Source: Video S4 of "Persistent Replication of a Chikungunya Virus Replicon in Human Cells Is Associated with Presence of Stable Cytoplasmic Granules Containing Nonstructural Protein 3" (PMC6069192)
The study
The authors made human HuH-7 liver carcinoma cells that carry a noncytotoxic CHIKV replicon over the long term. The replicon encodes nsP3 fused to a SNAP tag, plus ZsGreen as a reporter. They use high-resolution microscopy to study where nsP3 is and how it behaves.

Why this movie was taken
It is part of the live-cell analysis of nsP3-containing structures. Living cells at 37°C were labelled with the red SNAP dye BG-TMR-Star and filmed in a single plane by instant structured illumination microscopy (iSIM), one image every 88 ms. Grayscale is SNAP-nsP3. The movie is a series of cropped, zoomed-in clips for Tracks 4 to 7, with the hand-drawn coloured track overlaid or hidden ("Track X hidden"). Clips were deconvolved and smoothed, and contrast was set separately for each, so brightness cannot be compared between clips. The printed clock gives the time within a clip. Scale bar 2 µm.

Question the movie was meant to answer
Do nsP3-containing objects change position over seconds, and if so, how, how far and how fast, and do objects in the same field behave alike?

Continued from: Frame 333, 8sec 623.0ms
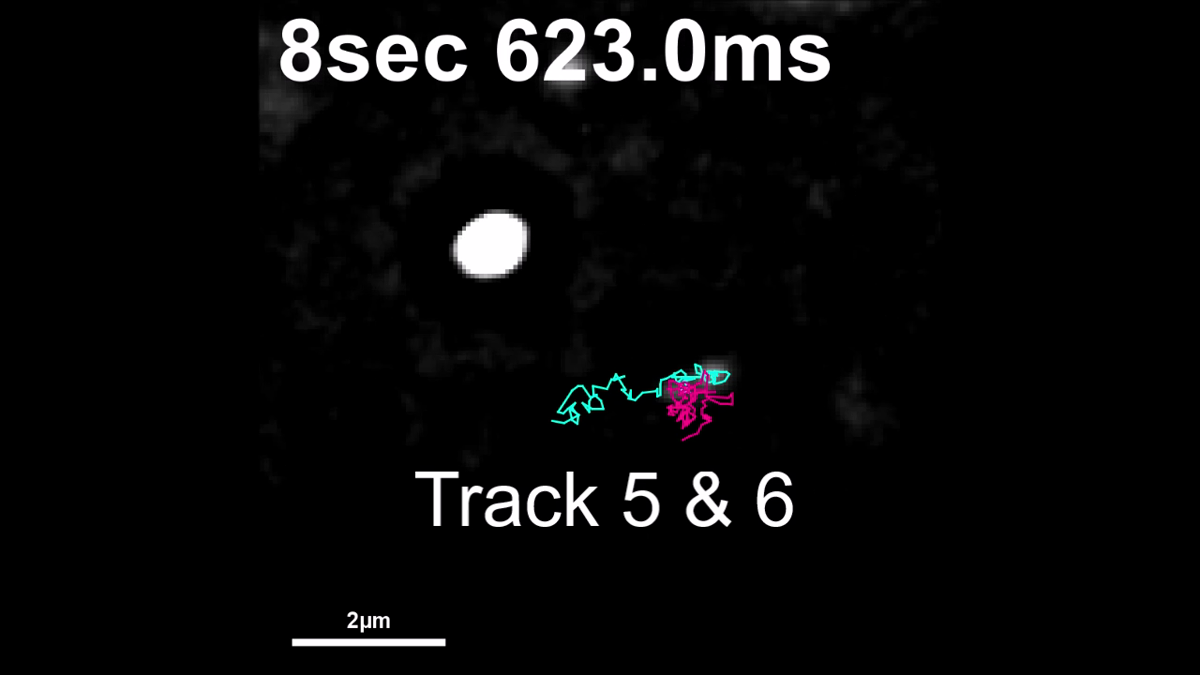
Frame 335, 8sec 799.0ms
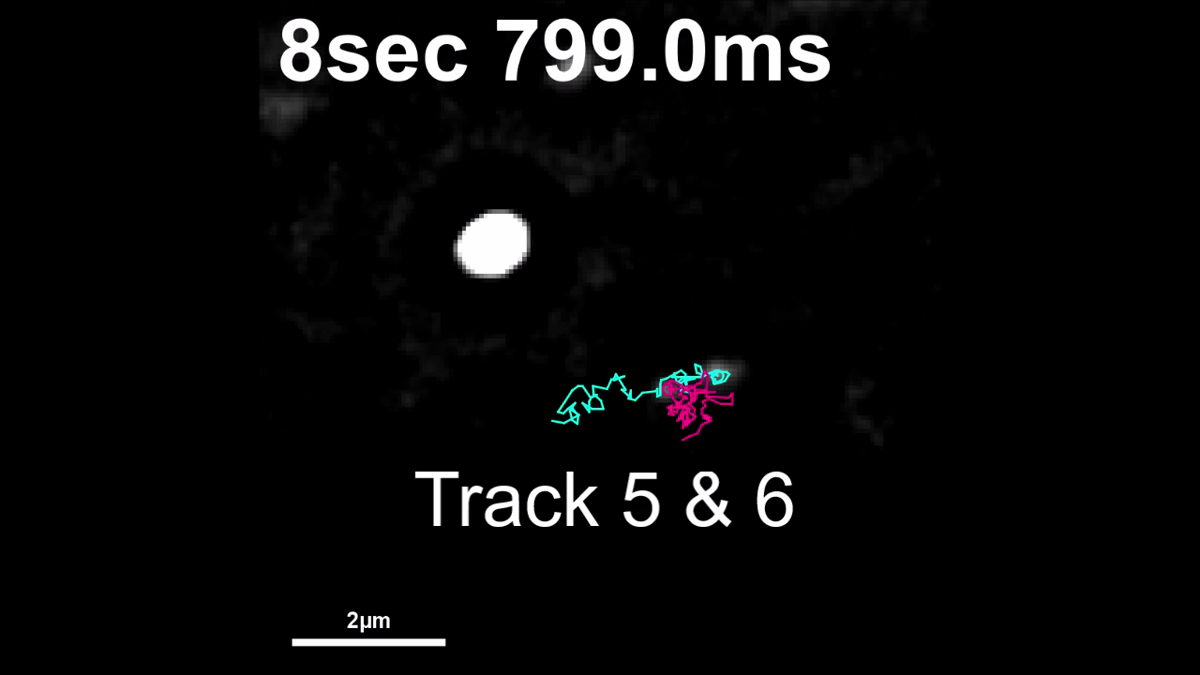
The two tracked nsP3 puncta remain separate at the end of this clip, with no new run, stop or fusion. Only 0.18 s passes, two camera frames. The punctum that made the longer journey stays near the end of its path, shifting by no more than about 0.1 µm. Its neighbour's marker appears to hop about 0.2 µm away from it, but the overlay hides the punctum there, and a hop this size falls within that punctum's usual back-and-forth. It fits local wandering and cannot be called a directed step.

The large body moves less than 0.05 µm, so the surrounding cytoplasm is nearly still at this moment. The pair are now about 0.6 µm apart, still neighbours but resolved, so their close approach was not a lasting merger. The cytoplasmic nsP3 mottling changes between these frames, but signal this faint is close to noise and does not show redistribution.

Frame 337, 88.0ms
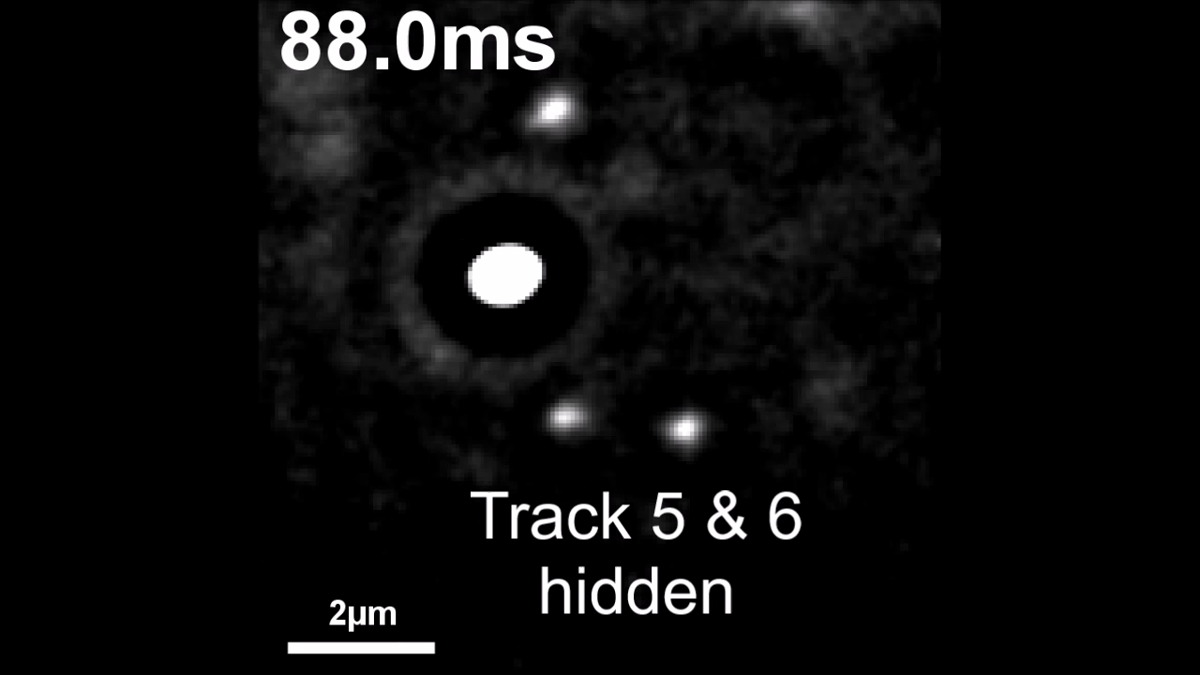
The clip restarts without its overlay, so the jump back is a replay and not nsP3 movement. Uncovered, the two tracked objects are compact nsP3 puncta about 0.4-0.5 µm across and 1.6 µm apart, with no visible nsP3 bridge between them. They therefore begin as separate structures, and their later approach is an encounter rather than a body rejoining a fragment.

Comparing this start with the earlier end, and measuring from the large body to remove shared drift, one punctum makes a net journey of about 2.1 µm in 8.7 s. Its neighbour ends within roughly 0.3 µm of where it began. Cytoplasmic movement therefore cannot explain the long journey, and the neighbour's confinement looks stronger than I suggested when drift weakened it. A loose tether or a crowded pocket could hold it, while intermittent motor pulls probably move the other.

Both puncta are much brighter here than at the end, which probably reflects bleaching or defocus rather than disassembly.

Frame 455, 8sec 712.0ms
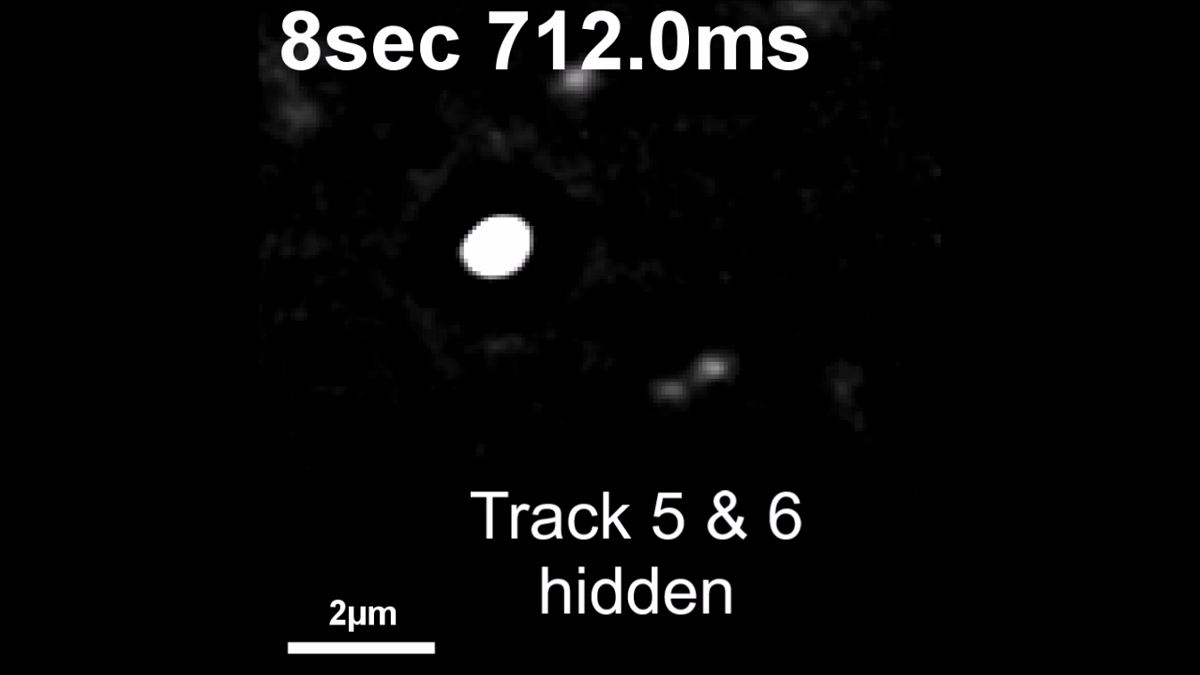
The two nsP3 puncta approach, overlap and come apart again, so their encounter is real and does not end in stable fusion. Their separation falls from 1.9 µm at 2 s to 1.1 µm by 3.0 s and 0.2 µm by 4.1 s. From 4.2 to 4.9 s they form one spot, elongated at first and brighter than either punctum at 3.0 s, as two unresolved bodies would be. At 5.1 s two peaks reappear 0.4 µm apart, now lying across their line of approach, so the pair has turned. They stay side by side, merging again only for moments near 6 and 6.7 s, widen to 0.7 µm near 7.4 s, close to 0.4 µm near 8.4 s and end about 0.6 µm apart. Such company for over four seconds suggests a loose contact, a shared filament or a common pocket more than two objects simply passing, though different depths remain possible.

Before meeting, both puncta jiggle alike, about 0.19 µm in 0.3 s. Only over longer times do they differ, one gaining ground and the other staying local, so the mobile one probably has a slow directed pull added to ordinary diffusion.

The overlap leaves identities uncertain: the overlay's assignment gives one 2.1 µm traveller and one confined neighbour, but swapped identities would give about 1.5 and 0.7 µm relative to the large body. The contrast between a pulled and a tethered punctum therefore depends partly on the authors' linking.

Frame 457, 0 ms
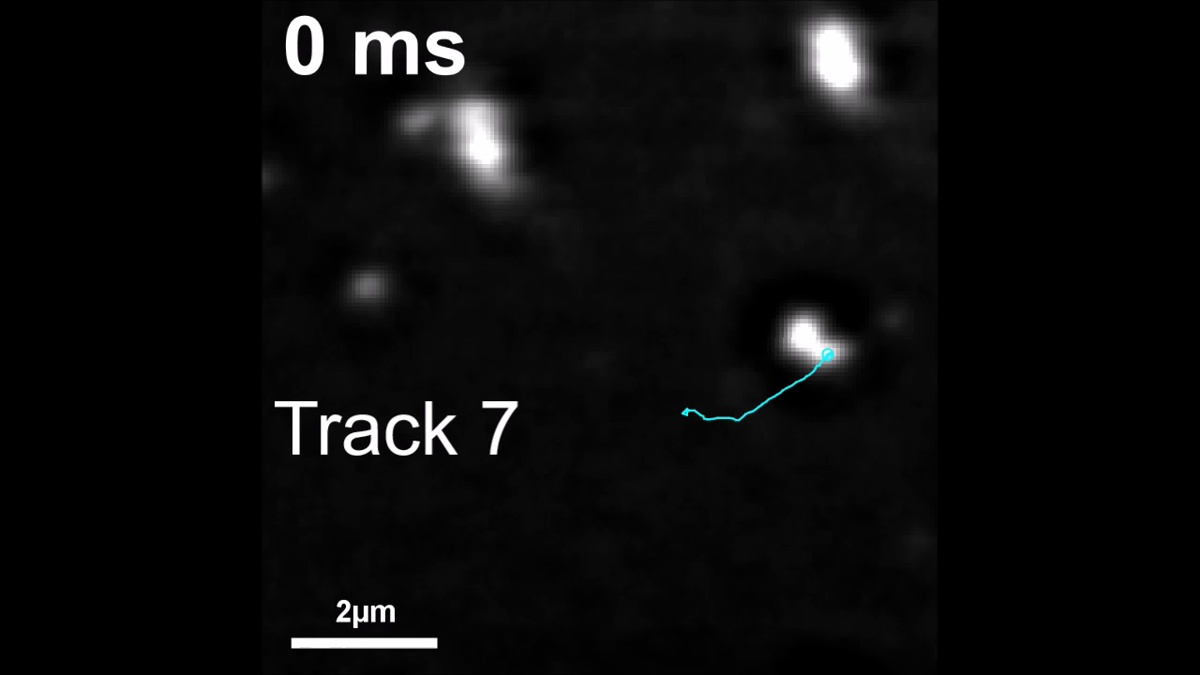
The movie moves to a third region, so nothing here continues Tracks 5 and 6, and no motion can be read yet. The new question is whether a small nsP3 package leaves a larger body. Track 7 begins on a bright lobe about 0.4 µm from the centre of a compact body, joined to it by continuous signal. The lobe could be budding off, docked on the surface, or a separate punctum too close to resolve.

The drawn path leads away for about 2.3 µm, and its ends lie roughly 2.1 µm apart. One bend and little backtracking suggest motor-driven departure, with the bend perhaps marking a filament switch, but speed and timing are still unknown.

Two other bodies, about 1-1.4 µm long, are elongated in a similar direction, and one looks multi-part with a faint companion. They may be clusters of smaller nsP3 units, perhaps aligned on shared filaments, or examples of the rod-like nsP3 structures described earlier in HuH-7 cells with this tagged replicon (PMC5515888). They and an isolated round punctum can reveal drift.

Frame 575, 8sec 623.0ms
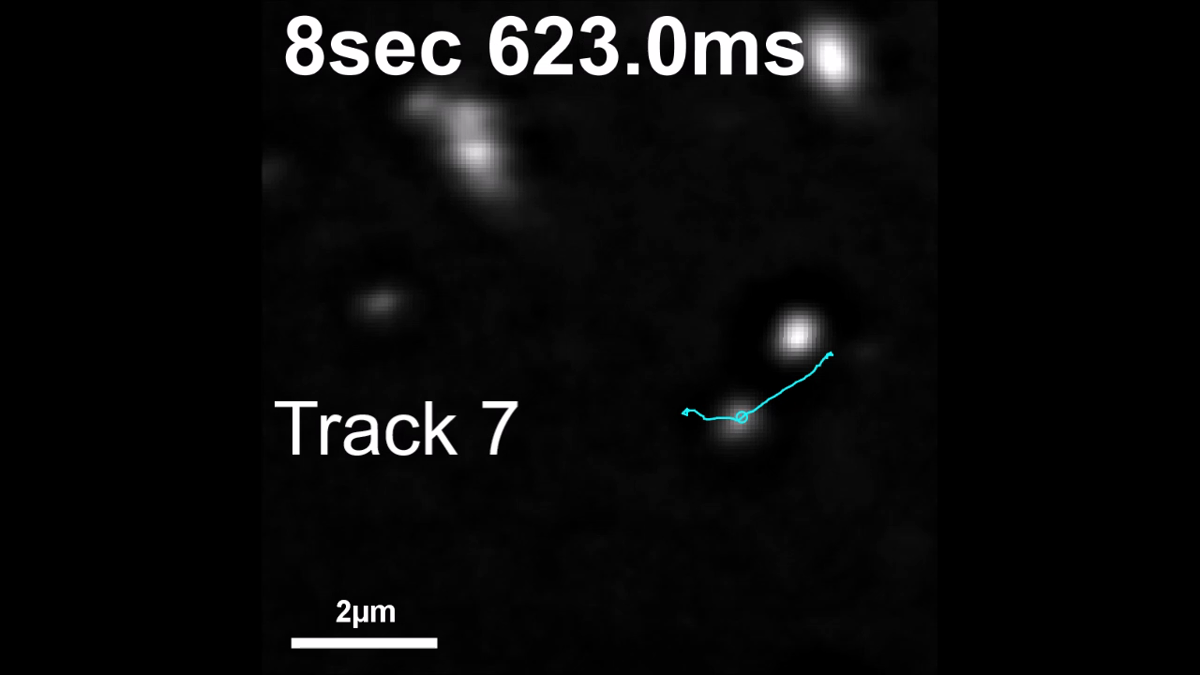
The nsP3 lobe is a separable punctum: it lingers against the compact body, then leaves, probably pulled by a motor along a filament. For about 3 s it moves less than 0.1 µm, as if docked. By 4.4 s it has begun to slip along the body's flank, staying roughly 0.4 µm from its centre, and at 5.9 s the pair are still in contact but lie along a new axis. By about 6.7 s a clear gap separates them, during the punctum's fastest leg at about 0.5 µm/s. It then slows to about 0.2 µm/s and now sits at the track's bend, 1.4 µm from the body, which could mark a pause or filament crossing.

The body left behind shifts no more than about 0.1 µm, and the isolated punctum only wanders about 0.3-0.4 µm, so drift cannot explain the departure. Sliding around the flank before leaving fits release of a docked punctum at least as well as budding; general dimming prevents judging whether the body lost nsP3.

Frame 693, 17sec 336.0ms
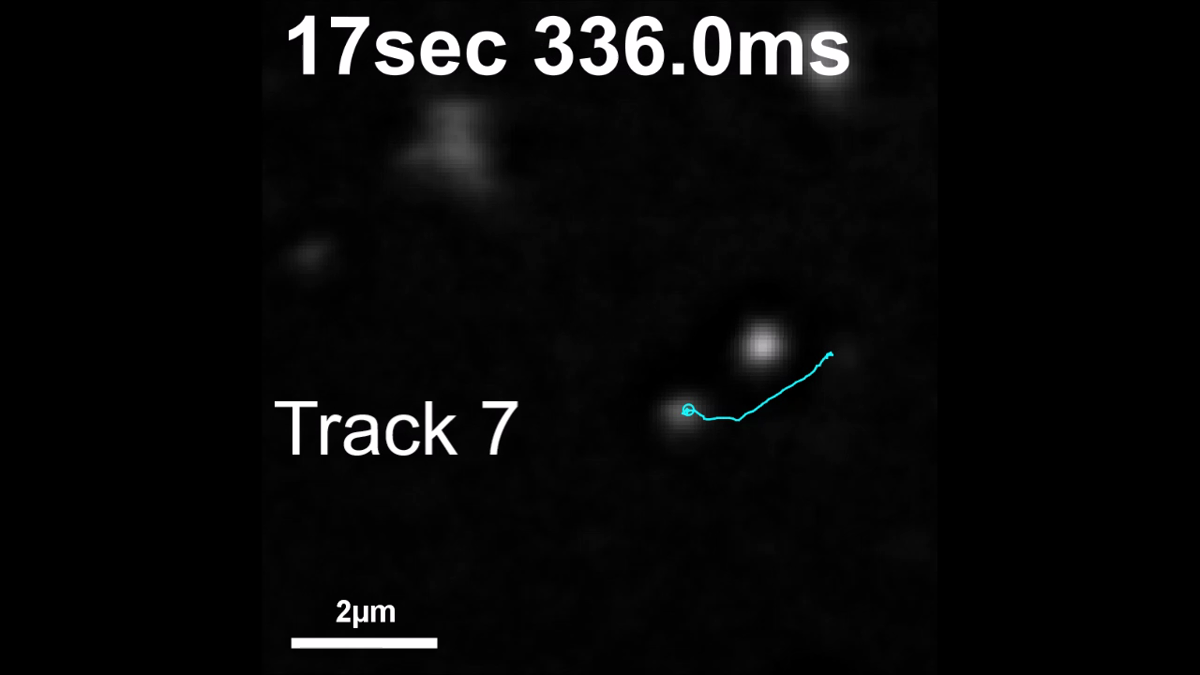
The nsP3 punctum completes its escape and then stalls, as expected if its motor detached or it caught on a tether. Past the bend it advances about 0.6-0.7 µm at 0.1-0.25 µm/s until roughly 12.9 s, then stays within about 0.15 µm for 4.4 s. It neither returns nor rejoins its former partner, so the departure was lasting over this clip.

The body left behind is not permanently anchored. It holds still until about 11.4 s, then creeps 0.5 µm the same general way at about 0.1 µm/s, so the gap widens to about 1.7 µm before narrowing to 1.4 µm. Its late start suggests separate pulling or local cytoplasmic flow, not a fixed link.

The isolated punctum also travels about 1.1 µm, mostly before 12.9 s, so it is no longer a drift reference, and local flow may have helped Track 7. The multi-part cluster nonetheless barely moves then, ruling out uniform drift. It later shifts about 0.3 µm and fades unevenly: its peak drops by about a third between 11 and 12.5 s while the former partner's does not, so bleaching alone cannot explain the loss. Moving out of the focal plane is the likeliest cause, but disassembly is not excluded.

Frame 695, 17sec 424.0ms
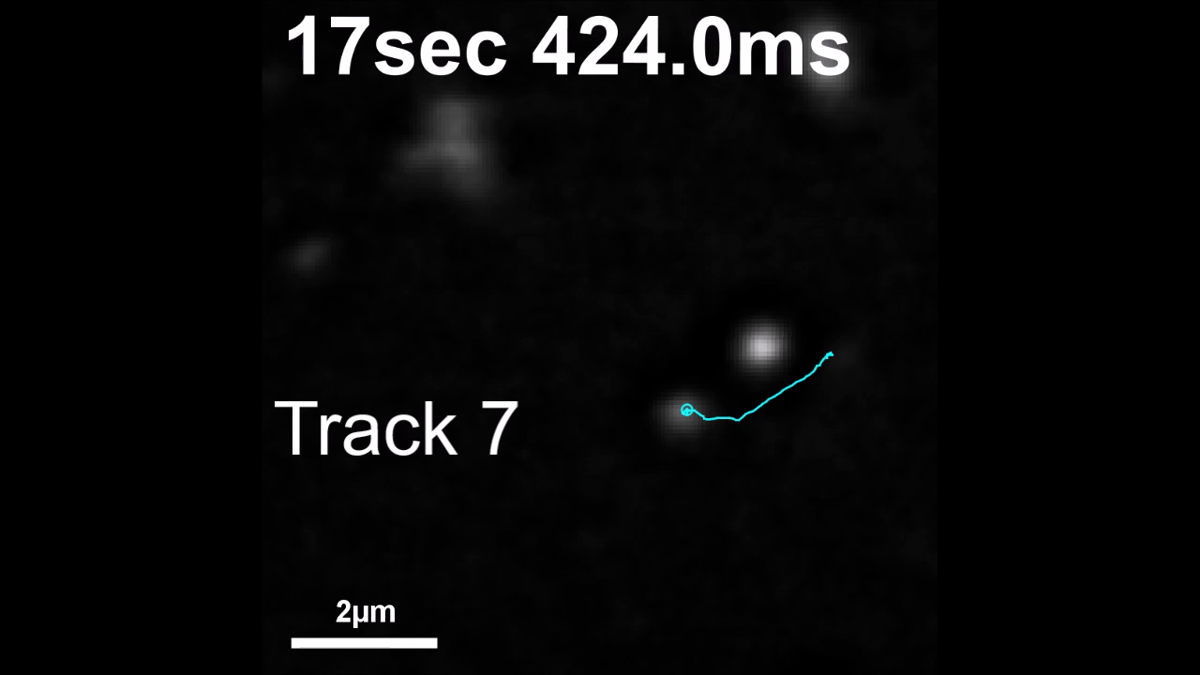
The Track 7 punctum remains stalled, with no new run, return or fusion. Only 88 ms passes, a single camera frame, and its marker shifts about 0.03 µm, within its usual jiggle. A fast run like Track 4's would have carried it about 0.25 µm in this time, so no motor is pulling it at that speed now. A slow step at 0.1-0.5 µm/s would cover under 0.05 µm and could not be told from jitter, so the case for a tether or lost motor rests on the preceding 4.4 s of confinement.

Its former partner moves no more than about 0.03 µm, leaving the two about 1.4 µm apart as separate nsP3 structures. The multi-part cluster changes slightly in its internal brightness, but such a faint, hazy signal does not show nsP3 subunits rearranging.

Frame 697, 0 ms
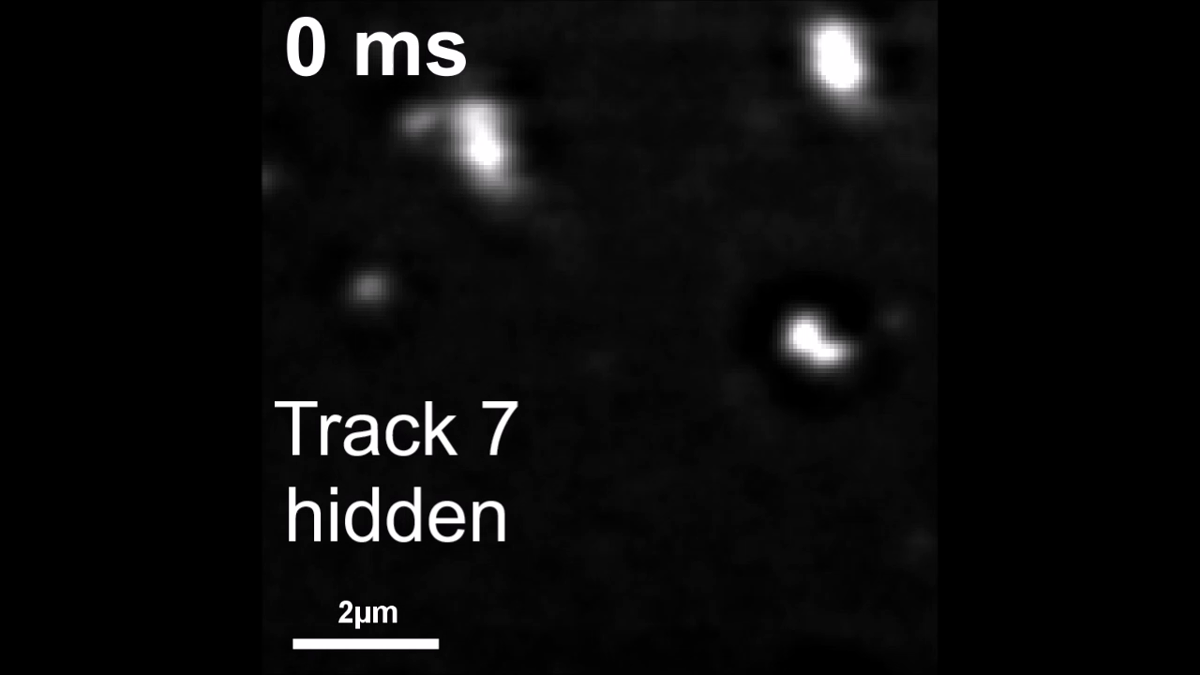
The clip replays without its overlay, so the jump back is not nsP3 movement. Uncovered, the Track 7 object is a bright, distinct nsP3 punctum pressed against the compact body, their centres about 0.45 µm apart with continuous signal between them. A notch between the two suggests docked neighbours or a bud with a neck, but at this separation blur alone could bridge them.

Comparing this start with the earlier end, the punctum makes a net journey of about 2.1 µm in 17.4 s, against 0.6 µm for its partner and 0.9 µm for the isolated punctum. All share a heading component, so local flow probably contributes. Relative to its partner, however, the punctum still moves about 1.6 µm and ends roughly a quarter turn around it. Flow carrying both together would not separate them this way, so an additional motor pull remains likely.

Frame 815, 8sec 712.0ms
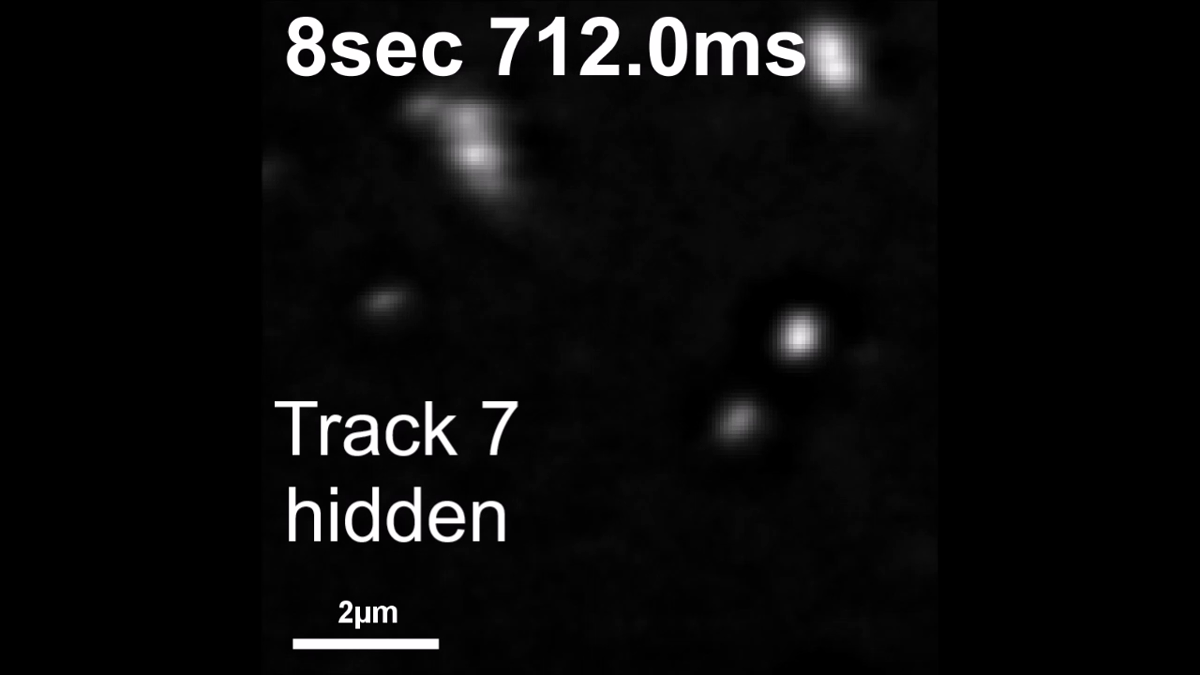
With the overlay gone, the nsP3 punctum itself detaches from the compact body, so the departure does not depend on the authors' marker. It stays docked for about 3 s, then swings roughly 65° around the body by 5.9 s while remaining 0.4-0.5 µm from its centre. At that point the two show separate peaks with a dim waist. The punctum then leaves at about 0.5 µm/s, slows to 0.2 µm/s, and ends 1.4 µm away, with no visible nsP3 thread.

Simple budding from a fixed neck would not predict this swing. Sliding or rolling before a probable motor pull fits release of a docked neighbour better, though the pair could have pivoted together before splitting. As the punctum pulls clear, the remaining body is itself elongated roughly toward it, nearly twice as long as wide around 6.2-6.5 s, and becomes almost round by about 8.8 s. It may be a soft body stretched and then released, or two close units that tilt; the label cannot decide. It shifts less than 0.1 µm, so flow did not carry both.

As the multi-part cluster dims from saturation, two peaks about 0.5 µm apart emerge, supporting an assembly of smaller nsP3 units but not showing that it is separating.

